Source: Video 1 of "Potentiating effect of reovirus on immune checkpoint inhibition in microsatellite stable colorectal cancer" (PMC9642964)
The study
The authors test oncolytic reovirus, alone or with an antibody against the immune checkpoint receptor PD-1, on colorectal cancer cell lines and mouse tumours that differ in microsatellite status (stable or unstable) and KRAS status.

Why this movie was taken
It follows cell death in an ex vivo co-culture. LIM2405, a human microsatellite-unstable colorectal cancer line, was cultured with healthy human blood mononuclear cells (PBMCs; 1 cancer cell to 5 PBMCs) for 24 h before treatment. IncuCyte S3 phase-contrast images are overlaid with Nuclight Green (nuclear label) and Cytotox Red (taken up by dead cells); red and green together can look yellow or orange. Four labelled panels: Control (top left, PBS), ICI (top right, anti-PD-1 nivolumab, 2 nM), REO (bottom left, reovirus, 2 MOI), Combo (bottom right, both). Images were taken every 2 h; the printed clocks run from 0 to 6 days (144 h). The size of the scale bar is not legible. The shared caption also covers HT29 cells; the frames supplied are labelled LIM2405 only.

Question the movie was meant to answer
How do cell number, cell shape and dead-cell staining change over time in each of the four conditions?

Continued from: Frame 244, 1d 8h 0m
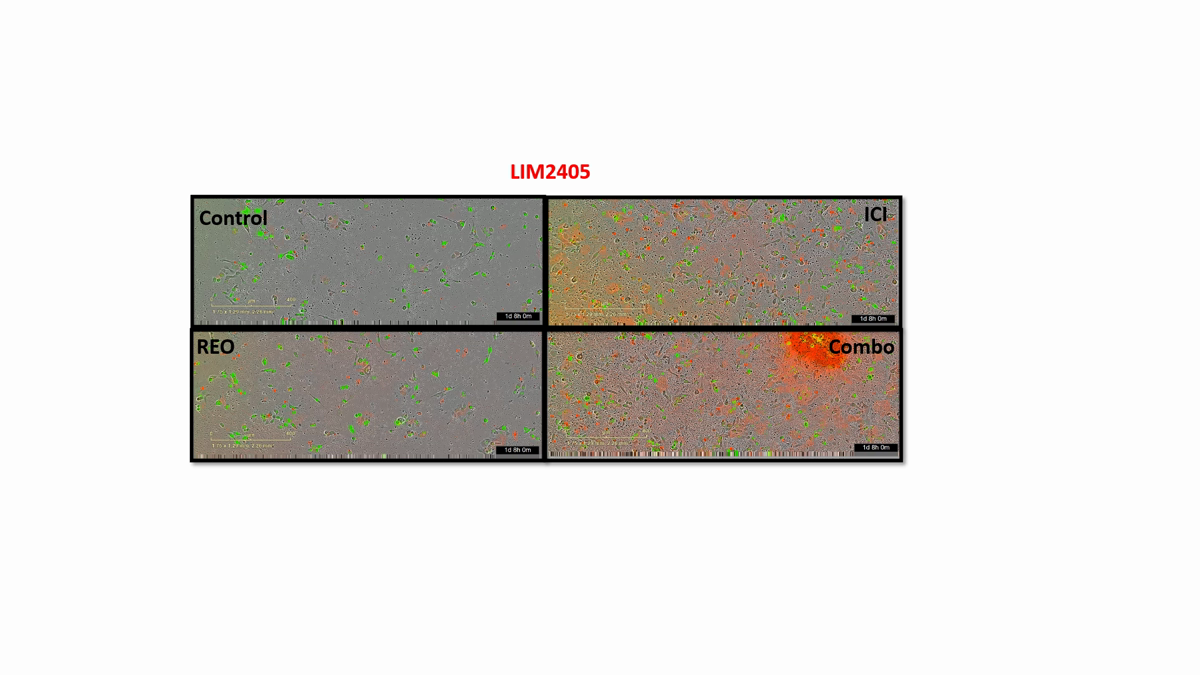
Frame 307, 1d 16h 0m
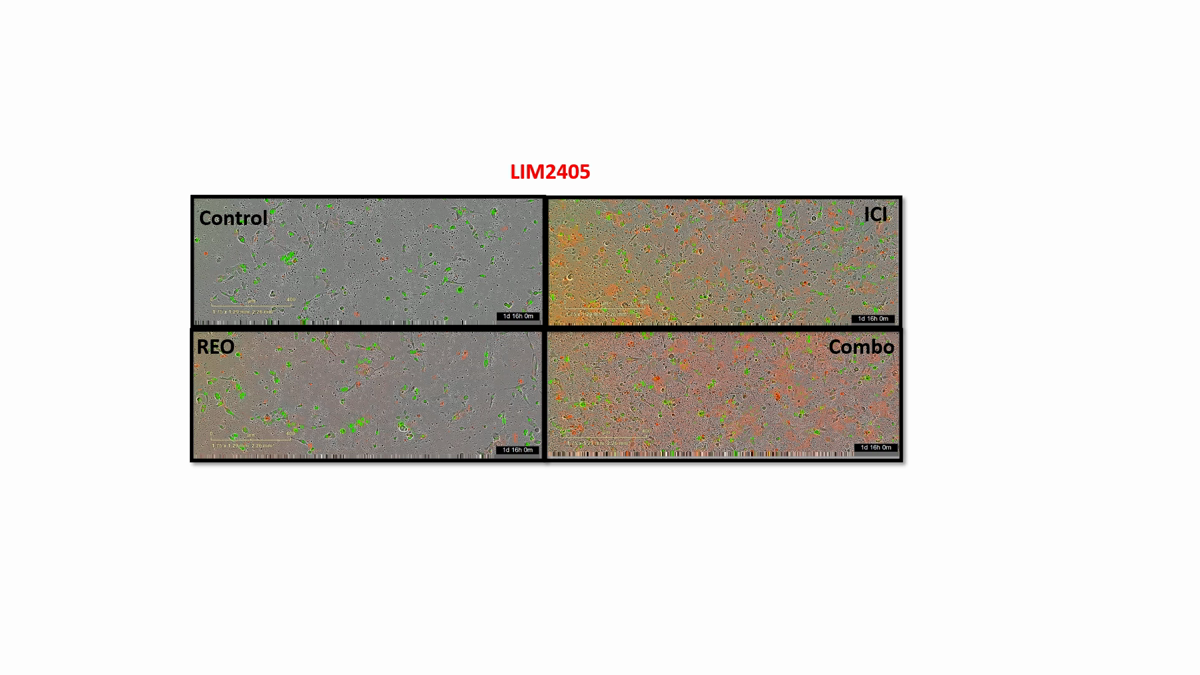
The co-culture is stirred between 38 and 40 h, moving loose cells rather than starting a wave of killing. Combo's large Cytotox-positive clump stays in place, shifting slightly, through 38 h, then is gone at 40 h while spread cells and the softer label around it remain. In the same interval small, dark cells nearly double in Control and rise by almost half in REO, scattered unevenly between the attached cells, while the already crowded ICI and Combo wells gain few. Division cannot do this in 2 h, so the PBMCs were probably redistributed by fluid flow, or more were added. The same flow would lift a loosely held clump, which digestion or phagocytosis could hardly clear so fast. Most PBMCs therefore rest on the plate without firm adhesion. The frames do not show what caused the disturbance; handling of the plate or adding treatment, about 20 h after the probable PBMC arrival, are possible.

In ICI, compact Cytotox spots become somewhat fewer or fainter, leaving diffuse patches, so the earlier build-up does not continue. Control and REO stay sparsely labelled, and their attached cells, probably LIM2405, extend long processes. Viable tumour cells therefore persist, with no clear treatment-driven death.

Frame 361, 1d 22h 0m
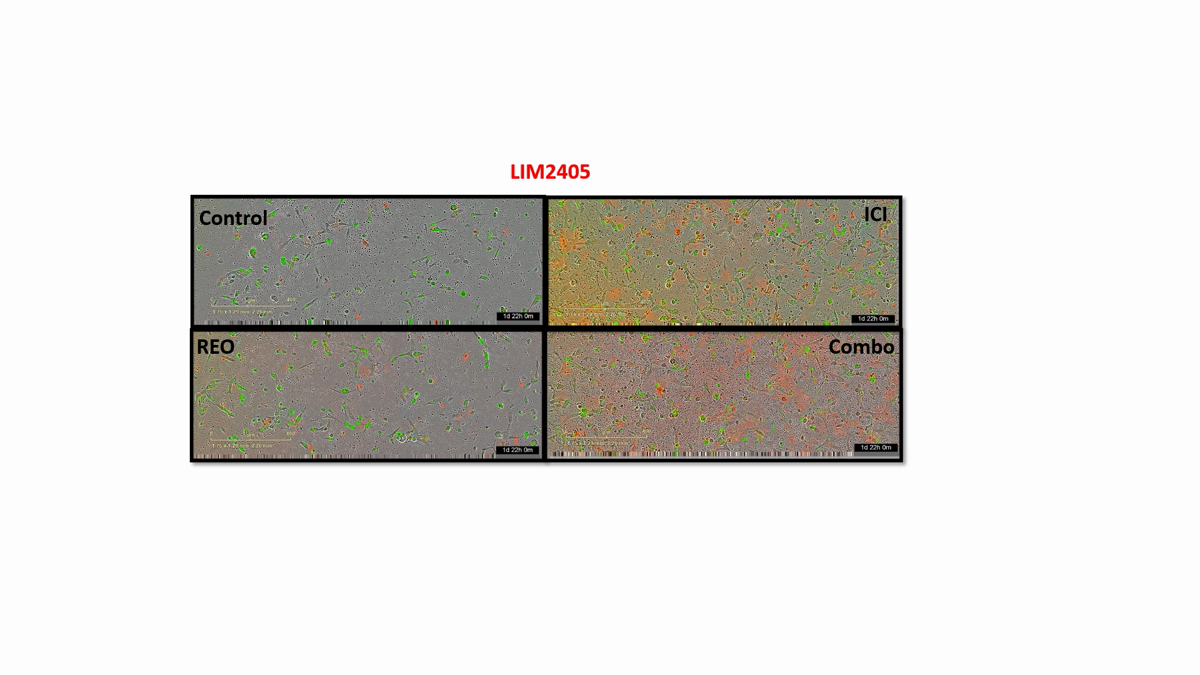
The attached cells, most likely LIM2405, are lengthening and moving while the burden of dead material holds in ICI and eases in Combo. Between 40 h and 46 h, longer, thinner spindles become clearer in Control, ICI and Combo, and REO keeps its elongated, labelled cells. That remodelling needs ATP, actin turnover and renewable adhesions, so many tumour cells remain viable in every condition.

The broad Cytotox patches in ICI and Combo stay in nearly the same places while cells around them change shape and position. This favours dead cells or released DNA resting on the plate over dye inside moving tumour cells. In Combo, compact spots and overall label decline, by about a third of the labelled area, so dead material there is turning over, with no expanding front of death. The small cells that became abundant in Control and REO at 40 h remain.

Several round, phase-bright cells stand out in ICI by 46 h; they could be entering mitosis, detaching or dying, and no division is seen. Nuclight label looks weaker in some Control and Combo cells, perhaps from dilution, dye loss or focus. If treatment began near 44 h, reovirus would probably have had too little time to lyse cells.

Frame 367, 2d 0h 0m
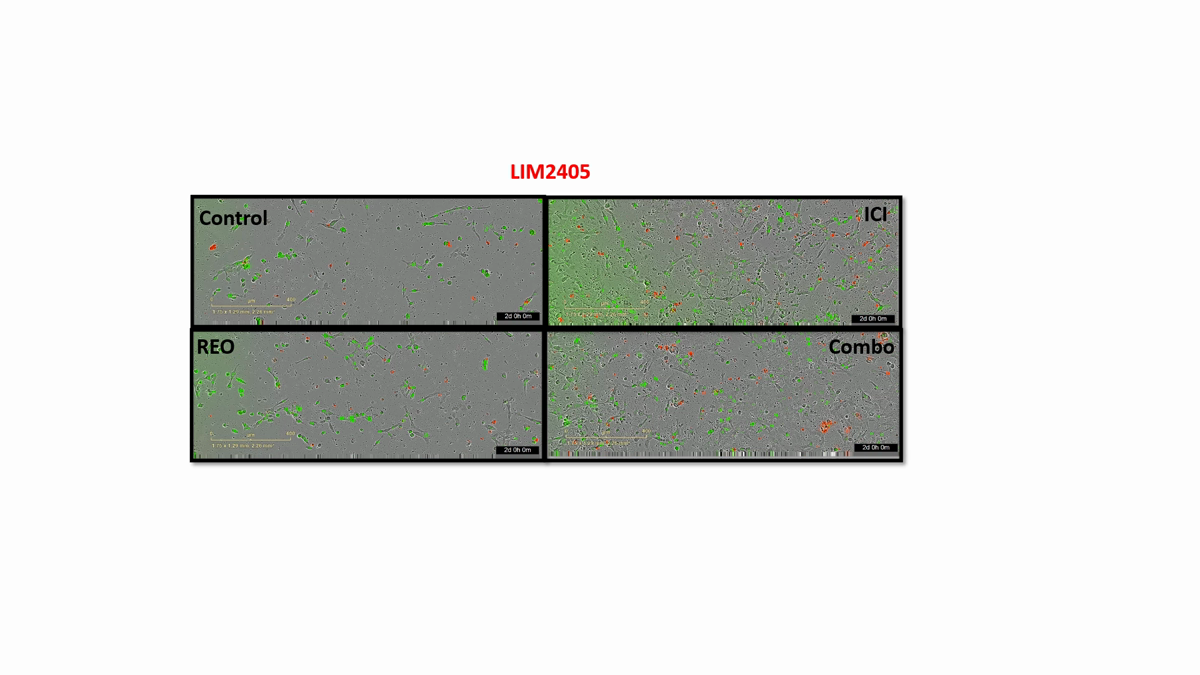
The co-culture has been disturbed, most likely by a medium change or treatment addition that washed loosely held immune cells and dead material away. Within 2 h, small dark cells fall by about half in Control and about a quarter in REO and Combo, while ICI, the most crowded, loses few. The tumour cells, probably LIM2405, stay attached as spindles in every condition, so strong adhesion separates the cells that stay from those that go. Trackable cells shift the same way by about 30 to 45 µm in Control, REO and ICI, far more than in ordinary steps, which fits the plate being removed and replaced.

The soft Cytotox patches in ICI and Combo are gone and the diffuse signal in REO clears, while compact positive spots remain or appear. The patches were probably loose debris, released DNA or unbound dye rather than tumour cells. In the companion HT29 recording label persists through 48 h, so this clearance is not simply the normal fate of dead cells at this age. Because the field has shifted, Combo's new Cytotox-positive clump and the small gain in bright Control spots are not evidence of fresh killing. If treatment starts here, about 28 h after the apparent PBMC arrival, 48 h is the better baseline, with fewer immune cells than before.

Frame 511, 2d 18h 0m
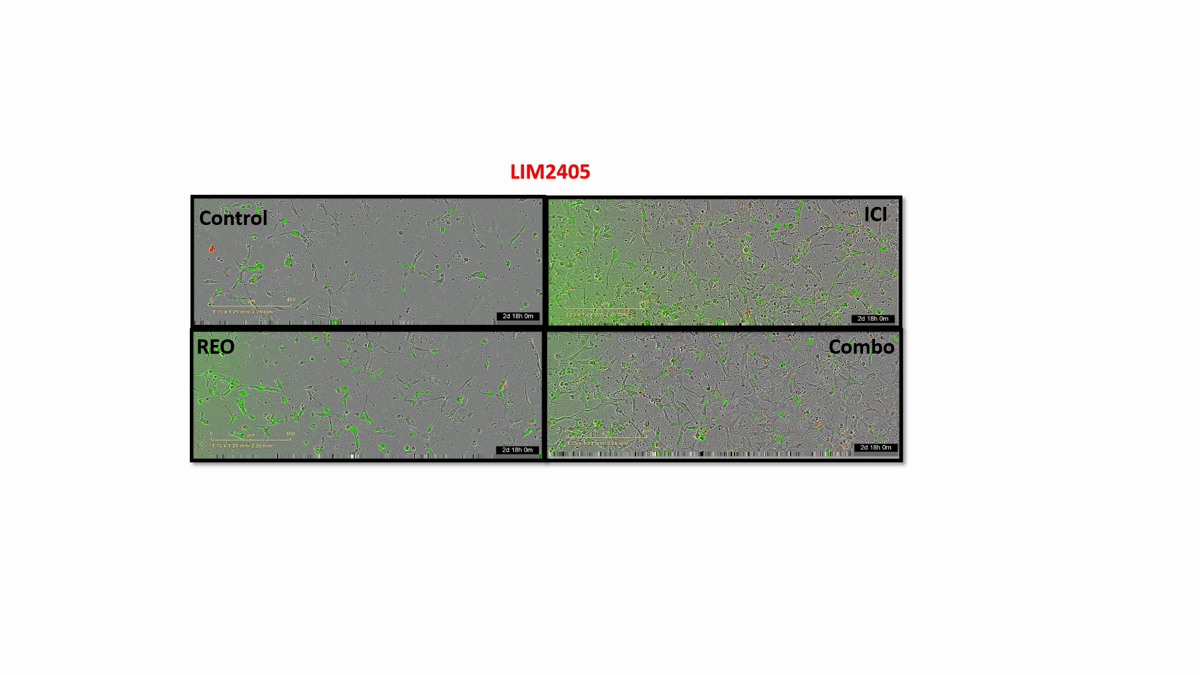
Live, attached cells are gaining ground while the dead-cell burden falls. Cytotox label declines in all four conditions until about 56 to 60 h. Control and REO then stay almost clear, while a few weak spots overlapping Nuclight begin to return in ICI, and fewer in Combo, by 66 h. Combo's clump is still bright at 50 h, then fades and breaks up until only weak, scattered signal remains. One Control spot stays bright in place throughout, so loss of dye cannot explain the whole decline. Dead cells, many probably PBMCs, are more likely detaching, losing degraded DNA or being engulfed by monocytes. Because Control clears too, this is not a treatment effect.

The attached cells, probably LIM2405, keep migrating and lengthening. ICI and Combo now form a denser mesh of thin, crossing spindles, which suggests some proliferation as well as spreading, though no division is resolved. REO's labelled cells also remain elongated and are slightly more numerous, about twice as many as in Control. If treatment began near 48 h, infection could still be in its intracellular phase; neither viral lysis nor sustained T-cell killing is visible.

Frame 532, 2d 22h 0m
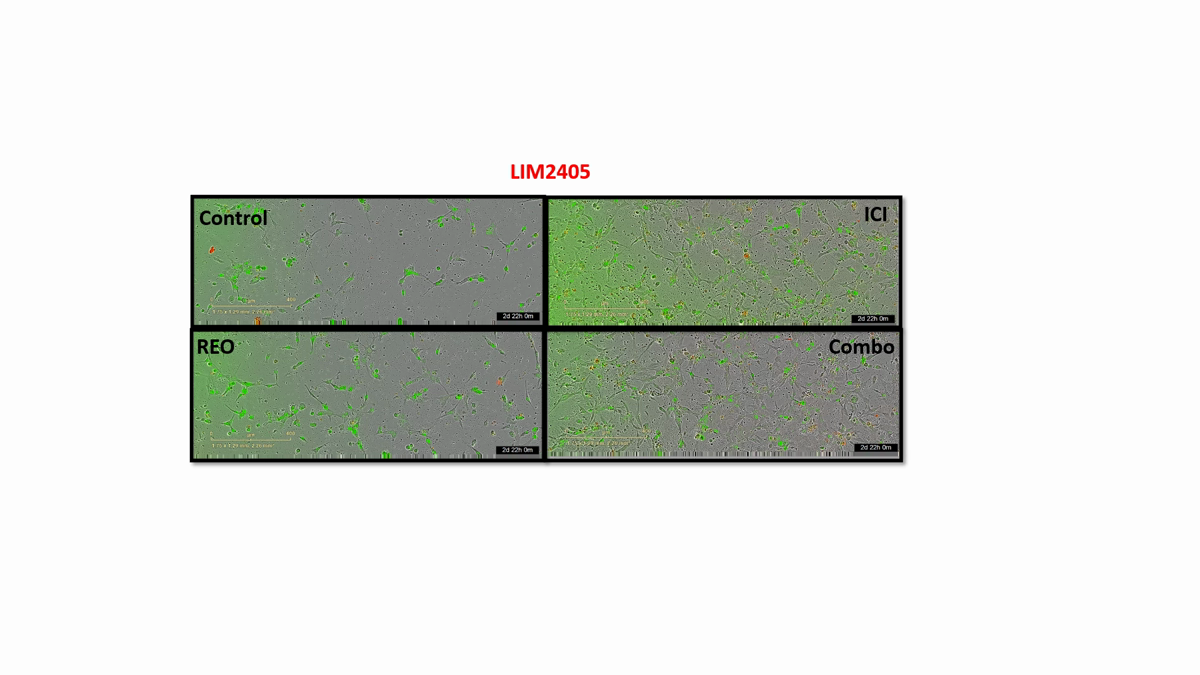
The attached cells, probably LIM2405, stay viable and motile, and the fall in dead-cell label has ended. In Control, a centrally placed group rearranges into longer, branched cells linked by thin processes, and labelled REO cells near the denser side of their culture shift and extend within each 2 h step. Movement that fast needs ATP and rapid turnover of adhesions and actin. The cells stay loosely connected rather than forming epithelial sheets, which suggests weak cell-cell adhesion at this density.

Control's Cytotox-positive cell and one in REO persist, and REO gains at most one or two small positive spots. In ICI and Combo, faint spots overlapping Nuclight become more frequent, reaching about a quarter of the labelled objects against less than a tenth in Control and REO, although brightly positive cells hardly increase. These are scattered cells, not a spreading front. If treatment began near 48 h, about 22 h have passed. In another colorectal line, HCT116, reovirus had no measurable effect on growth at 24 h but a strong one at 48 h [PMC4058046], so little viral lysis would be expected yet. Control's stronger Nuclight signal is partly rising background, not clear proliferation.

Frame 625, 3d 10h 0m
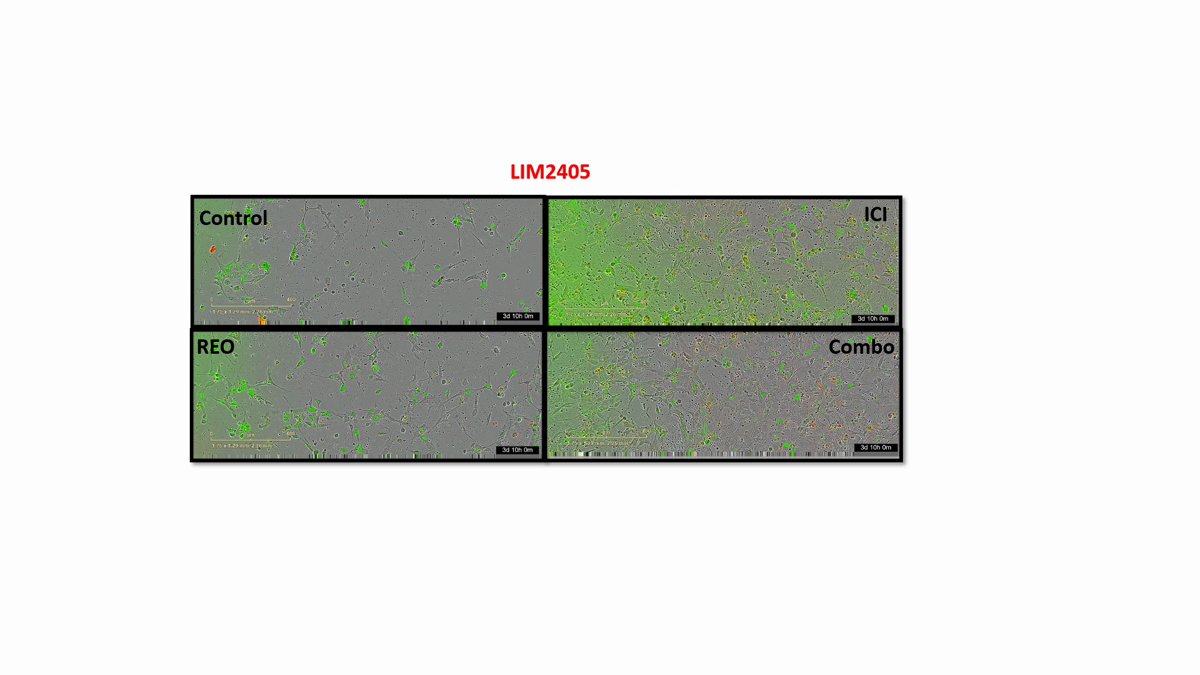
The attached cells, probably LIM2405, are still migrating and remodelling, but deaths now become more evident in the denser co-cultures. In ICI, Cytotox-positive spots rise from about a quarter to about half of the labelled objects between 70 h and 82 h, and in Combo from about a quarter to a third. Most overlap Nuclight, so many are probably tumour cells rather than PBMCs alone, yet they lie among intact spindles and form no spreading front. REO rises too, from a lower level, to about a fifth, while Control stays near a tenth. If treatment began near 48 h, 34 h would allow some viral lysis or T-cell killing, but REO's small rise does not yet separate virus from variation between fields. REO's earlier bright positive cell fades, and labelled cells there rearrange into a branched cluster.

Nuclight label weakens in many cells of all four conditions whose bodies remain attached, so this is not simply cell loss. Dye dilution by division, dye loss or reduced reporter expression could explain it. Control also contains more compact, dark round cells, perhaps rounding tumour cells or PBMCs, while its two persistent Cytotox-positive sites show that dead material can stay put for many hours.

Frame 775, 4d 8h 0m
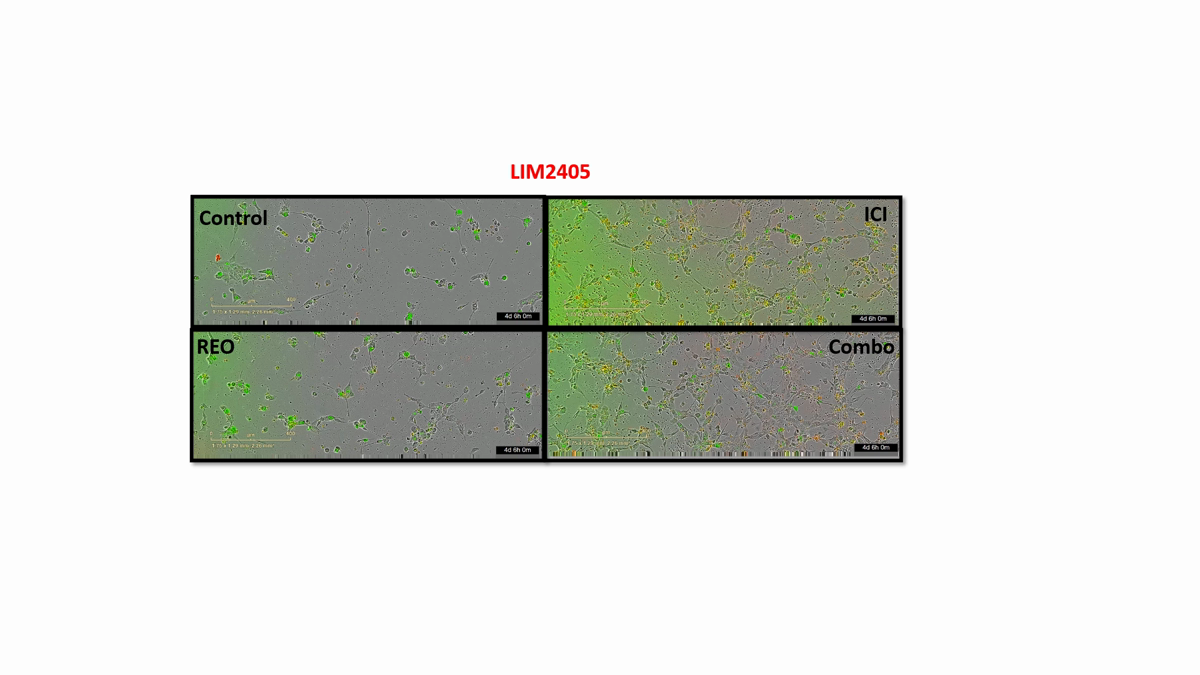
The tumour cells, probably LIM2405, first lose more membranes in the denser wells and then, in all four conditions, shift from separate, migrating spindles to compact clusters. The printed clock reads 4d 6h (102 h). Overlapping Cytotox and Nuclight label climbs before the clusters form: by 94 h about two thirds of labelled objects in ICI and half in Combo are positive while the mesh is still spread, and by 102 h about four fifths and three quarters. REO reaches about two fifths and Control a quarter. Over the same hours cells with Nuclight label alone become scarcer in every condition, most steeply in ICI and Combo. Membrane failure therefore does not wait for rounding, although trapped PBMCs may contribute.

Contraction becomes clearest after 94 h: Control cells shorten their processes into rounded, phase-bright groups separated by bare plate, REO cells gather into islands and chains, and the ICI and Combo meshes condense into branching strands. Actomyosin contraction, weaker substrate adhesion or stronger cell-cell adhesion could produce this. Because Control clusters too, virus or PD-1 blockade is not required; crowding, medium depletion or PBMC signals are possible. Control keeps one bright site while its other disappears. The bare areas alone do not prove cell loss.

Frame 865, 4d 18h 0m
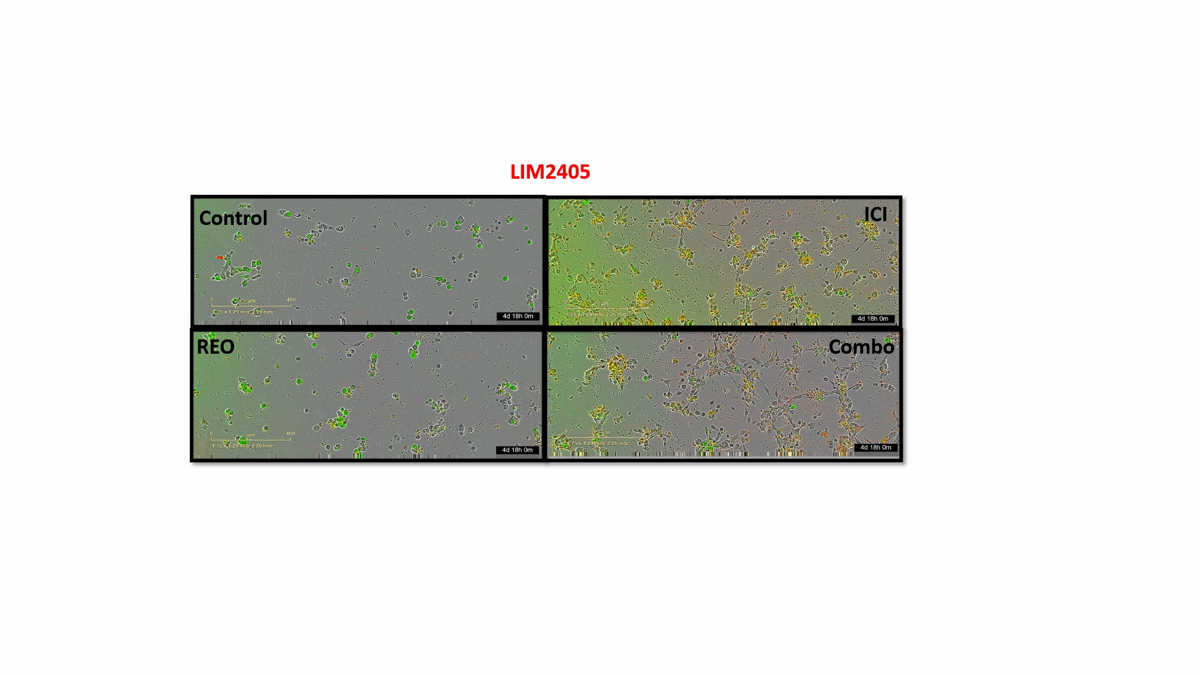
The attached cells, probably LIM2405, are pulling further into compact clusters as their hold on the plate gives way. ICI changes most: its branching strands shorten and many break up between 106 h and 114 h into knots of round cells with bare plate between them, though some stay linked by long processes. In Combo, strands on one side draw together into a dense aggregate by 114 h, while the other side still holds spindles with long processes, some retracting late. Control and REO groups also round up and lose processes. The inward, hours-long movement suggests active actomyosin tension with weakening integrin adhesion, and it still needs neither virus nor antibody.

Overlapping Cytotox and Nuclight label now marks about nine in ten labelled objects in both ICI and Combo, including parts of Combo where spindles are still attached, so packing alone cannot explain it. In REO about half are positive, against about a third in Control, some 66 h after a possible 48 h treatment; this modest gap would fit late viral killing but rests on one field each. Combo has caught up with ICI without exceeding it, so added viral killing is not evident, and the higher starting density of both wells, in tumour cells and PBMCs, remains a confounder.

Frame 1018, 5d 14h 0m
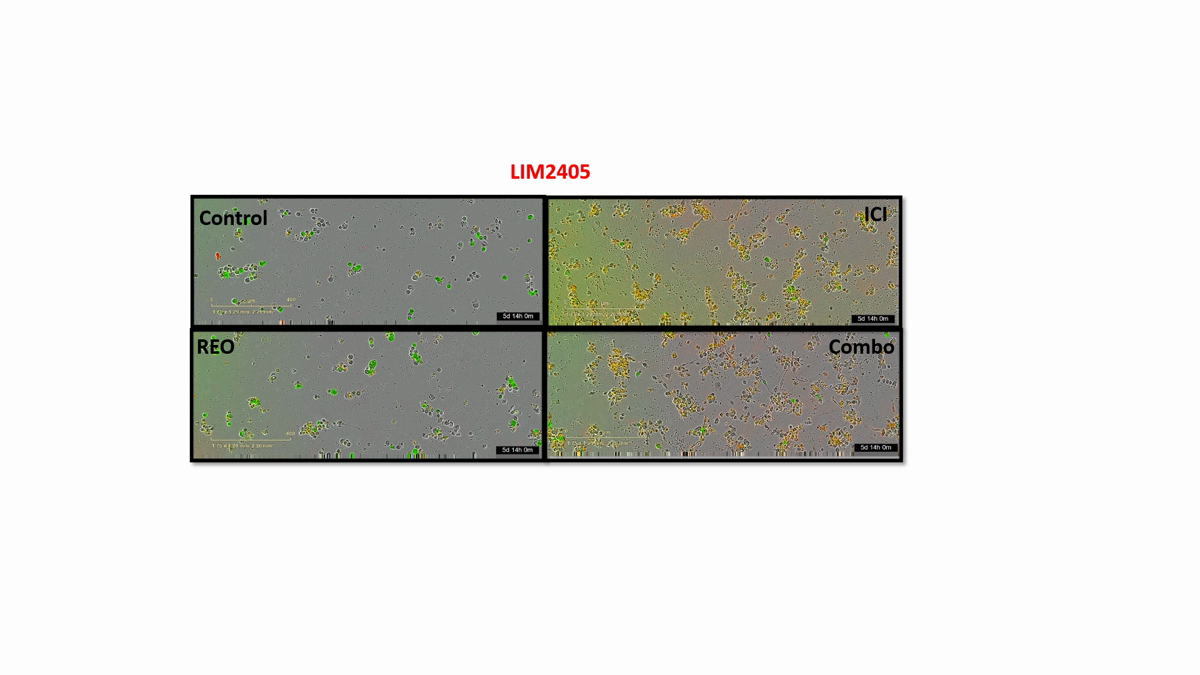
The last spread cells, probably LIM2405, are now losing their hold on the plate. Combo's remaining spindles still have long processes at 120 h, but most retract by about 126 h, and by 134 h the mesh has become rounded knots and single cells, with a few thin processes left. Retraction over hours fits failing integrin adhesion under actomyosin tension. Overlapping Nuclight and Cytotox label covers more of these rounded cells, about a third more area in Combo than at 114 h. Since most labelled objects there were already positive before the spindles retracted, detachment probably accompanies or follows membrane failure in many cells rather than always preceding it. ICI, which rounded earlier, keeps its labelled knots and changes less.

Control also forms tight, grape-like groups. A minority of its cells carry overlapping label besides the persistent bright site, but many others keep Nuclight alone or show no label. Rounding and packing alone therefore do not readily explain the far heavier label in ICI and Combo. REO's compact clusters carry more overlapping label than Control's, possibly late viral or immune killing, yet many of its cells lack it. Combo and ICI look alike, and medium depletion in these denser wells remains an alternative to T-cell or viral killing.

